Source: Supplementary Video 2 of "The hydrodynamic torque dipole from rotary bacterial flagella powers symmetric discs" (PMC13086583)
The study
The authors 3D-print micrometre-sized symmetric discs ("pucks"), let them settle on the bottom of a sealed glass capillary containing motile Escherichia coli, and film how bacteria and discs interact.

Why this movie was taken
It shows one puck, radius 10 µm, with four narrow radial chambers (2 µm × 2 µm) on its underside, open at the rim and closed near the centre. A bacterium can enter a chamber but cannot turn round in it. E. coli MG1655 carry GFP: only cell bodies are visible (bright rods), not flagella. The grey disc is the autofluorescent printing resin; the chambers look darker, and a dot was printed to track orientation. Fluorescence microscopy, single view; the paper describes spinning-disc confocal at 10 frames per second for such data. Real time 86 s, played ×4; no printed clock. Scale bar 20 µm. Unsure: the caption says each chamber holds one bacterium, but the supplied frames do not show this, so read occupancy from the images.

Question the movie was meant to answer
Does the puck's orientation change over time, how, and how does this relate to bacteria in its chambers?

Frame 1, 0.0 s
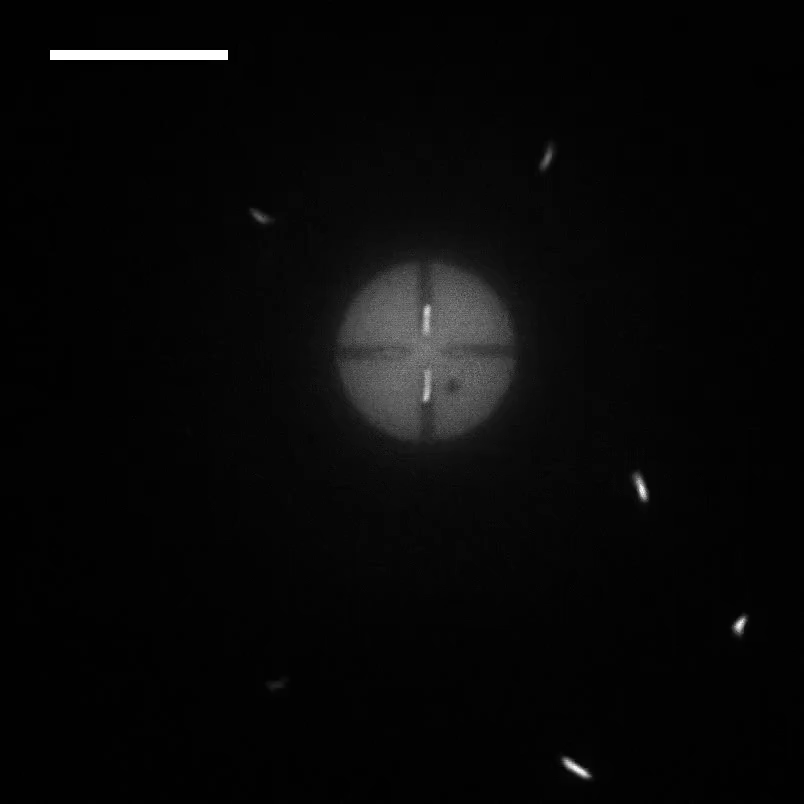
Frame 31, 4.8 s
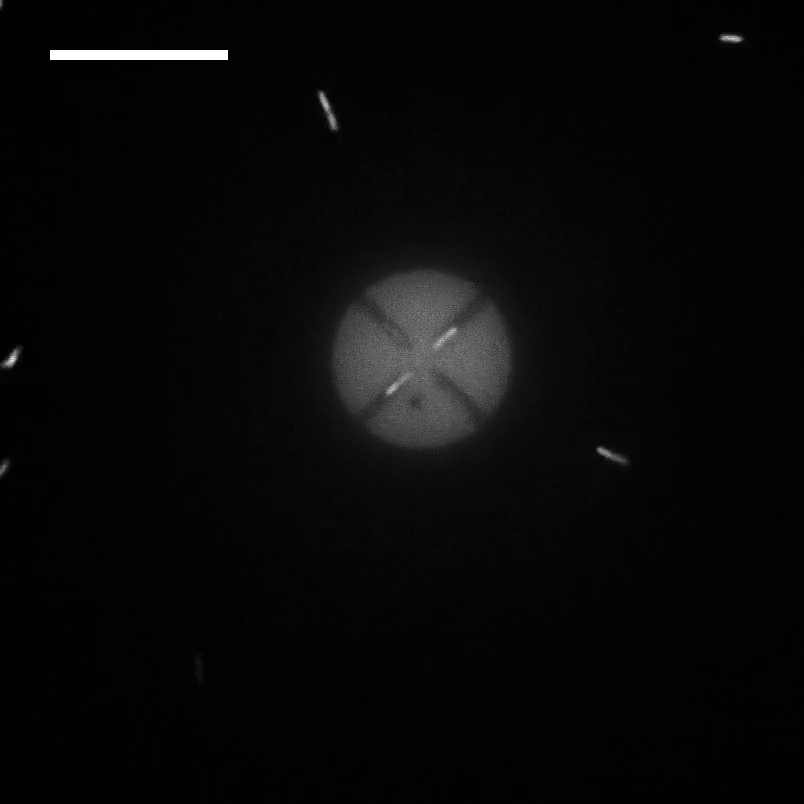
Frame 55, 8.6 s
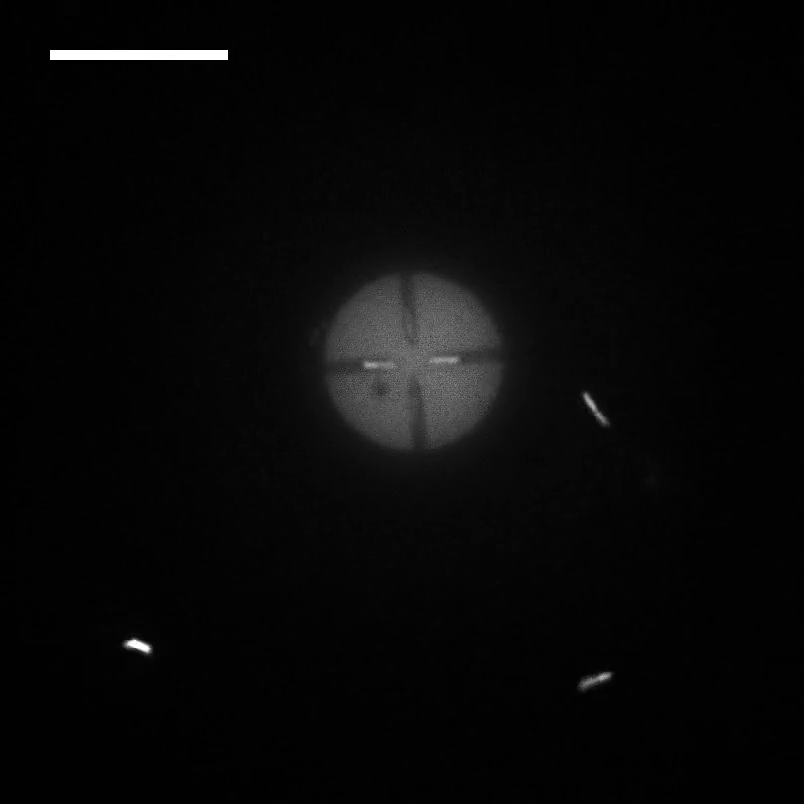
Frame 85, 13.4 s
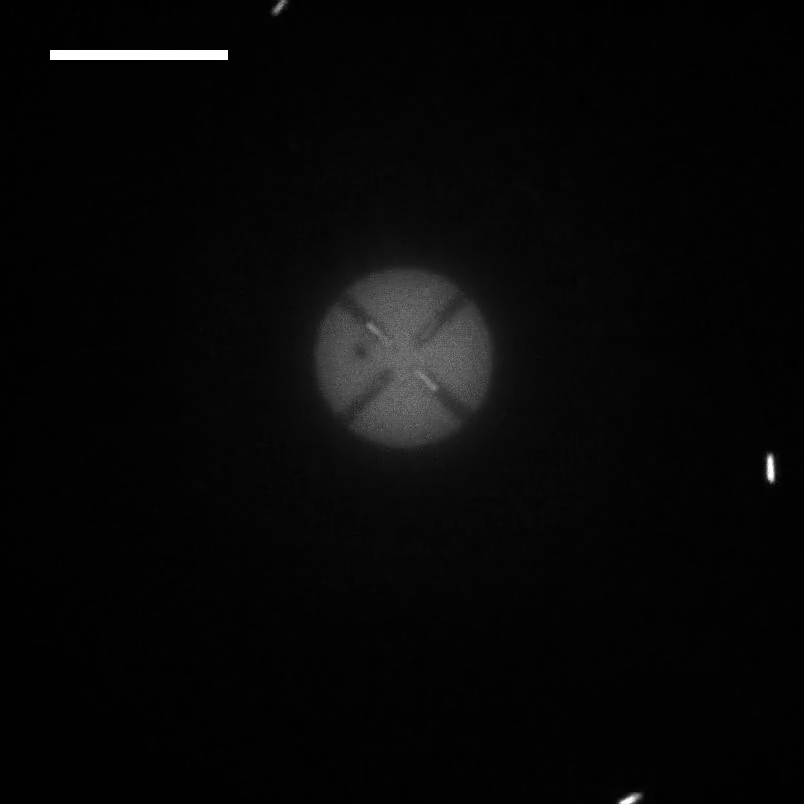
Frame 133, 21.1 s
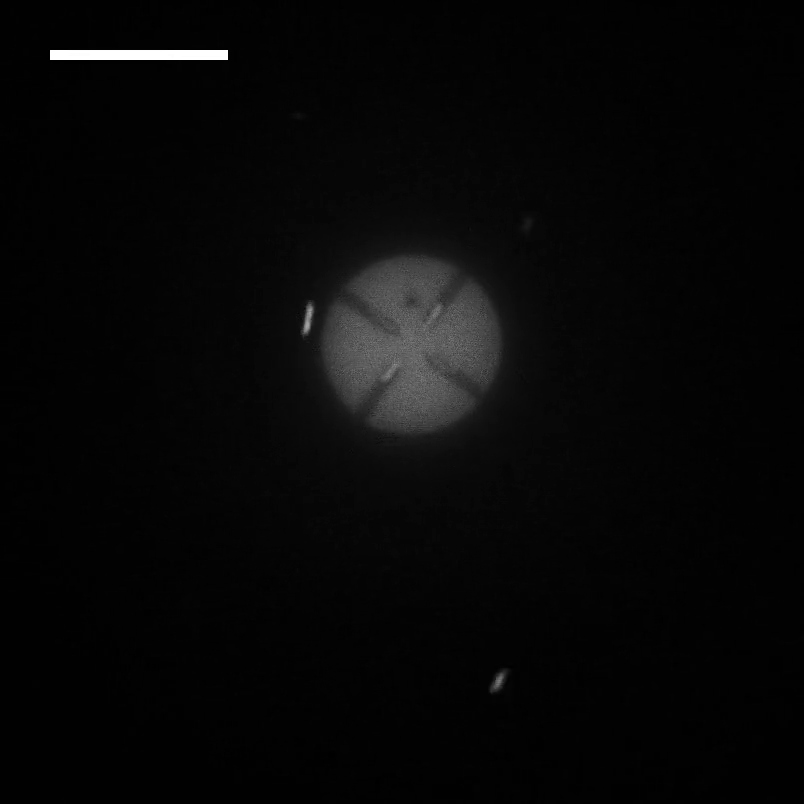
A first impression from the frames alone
Mirror-symmetric puck spins one way for about 2.4 turns, with or without visible free cells near it. Seen: the dot and chambers turn clockwise in this view by roughly 860° in 86 s, with no reversal. Spin continues when the surrounding field holds no visible free cell (46.0 s) and when none comes near the rim (46.7 to 49.6 s). Established: inertia is negligible at this scale, so torque must be supplied continuously, and thrust along a radial chamber gives no torque about the centre. Inference: the drive is carried by residents, and the direction must come from something handed, such as body and flagella rotating oppositely, or from chance off-centre pressing. This is the movie's central result, so it is striking but partly expected from the design.

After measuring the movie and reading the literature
Bacteria trapped under a symmetric disc spin it
A symmetric microscopic disc turned clockwise 2.4 times in 86 seconds whether or not free bacteria were near it, most likely driven by bacteria lodged in its four narrow chambers, which is the published main result of the source paper.

The disc's chambers are radial, so bacteria pushing straight inward should not turn it. Yet it turns. Tracking rim, chambers and dot through all 539 frames gives 861.5 degrees clockwise in 86 s, 0.182 rad/s, with no reversal above jitter. The dot keeps its place relative to the chambers, so this is not a tracking slip.

The first reader was right that free swimmers are not needed. Near 46 s the brightened field is empty, and for three more seconds cells are visible only far off, while the disc keeps its usual rate. With a corrected detector, the rate is 9.5 to 10.2 deg/s at every distance of the nearest free cell, and in 7 of 7 stretches with none within 5 micrometres the disc keeps turning clockwise. A disc without open chambers, in a denser bath, manages 0.44 deg/s.

Who drives it? Two bright residents bleach about ten-fold while the rate holds. The two chambers that look empty hold faint rod outlines; truly empty chambers in the paper's Fig. 1d do not. The caption's "one bacterium per chamber" is probably right, and the rate fits the paper's four-occupant discs.

Why one direction? I tracked 7 closed-chamber discs, this one and six in Video 4, and 7 of 7 turn clockwise, a poor fit to chance off-centre pressing. In an open channel the disc turns about 3 degrees and partly returns; the paper finds that this depends on body length and not on cell speed or angle. Body and flagella spin oppositely; under a roof, at different distances from the disc centre, their drags form a torque of fixed sign. That is the reader's "something handed". It is inferred here: flagella are invisible, and I found no paralysed or smooth-swimming control. The model also underpredicts most plotted rates.

This is the paper's title result, and the reader's proposed occupancy test is Fig. 4a,b. Earlier rotors with captured single cells needed tilted chambers and stated that radial ones give zero torque.

One leftover: at 73 s the spin falls from 11.9 to 6.8 deg/s as one resident shifts outward and tilts. It is one event, and over the whole movie resident position does not predict rate in any of the four chambers. Light damage, motor switching or changed drag remain open.

Verdict: real, soundly interpreted, and already the source paper's central claim.

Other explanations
1. Rim collisions by free, clockwise-circling cells: about 2%. For: real and clockwise in Video 1, 0.44 deg/s. Against: 24 times too slow in a denser bath; rate the same at every free-cell distance.
2. Off-centre pushing on dead end or walls: about 6% as main cause. For: some bodies lie tilted in their chambers. Against: sign should vary, yet 7 of 7 tracked pucks agree; authors estimate 0.002 rad/s per cell against about 0.03 observed; in open channels mean cell angle does not predict the turn. Not directly tested in closed chambers.
3. Handed flaw in the print: about 1%. Against: the puck barely turns before a cell enters (Fig. 1e).
4. Tracking slip, drift or stage rotation: excluded by the dot, constant radius and fixed scale bar.
5. Only two occupants drive this puck (same mechanism, different count): about 8%. Against: rod outlines in the other two chambers, absent from truly empty ones in Fig. 1d, and the four-occupant rate. For: outlines are faint, and one two-occupant puck reaches 0.12 rad/s.

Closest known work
PMC13086583 (source, opened): same movie, same finding, same handed mechanism; nothing of the submitted finding is left as new. PMC5493761 (opened, passages): 3D-printed rotors whose microchambers each hold one E. coli body, speed linear in cell number; differs because chambers are tilted 45 deg and thrust gives the torque, and it states that a radial configuration would give zero torque, the expectation the source overturns. Grober et al. 2023, clockwise colloidal aggregates in E. coli baths, is known only through the source's text and reference list; it did not appear in the search.

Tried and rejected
Four-fold angle ambiguity and duplicate frames: rejected. Free-cell proximity as driver: no relation, after replacing a detector that flagged rim glow. Resident radius as a predictor of rate: no relation in any of 4 chambers. Orbiting of the puck centre as a body-fixed force: 0.17 um/s, no larger than at a 1.5-fold test frequency, so not established. Bleaching as loss of drive: rate stays while GFP fades. A bright stripe at 33 to 34 s in the kymograph affects all chambers at once and looks like a display or coding artefact. Rod outer-end measurement failed with an index error (end of). Searches gave no closer match.

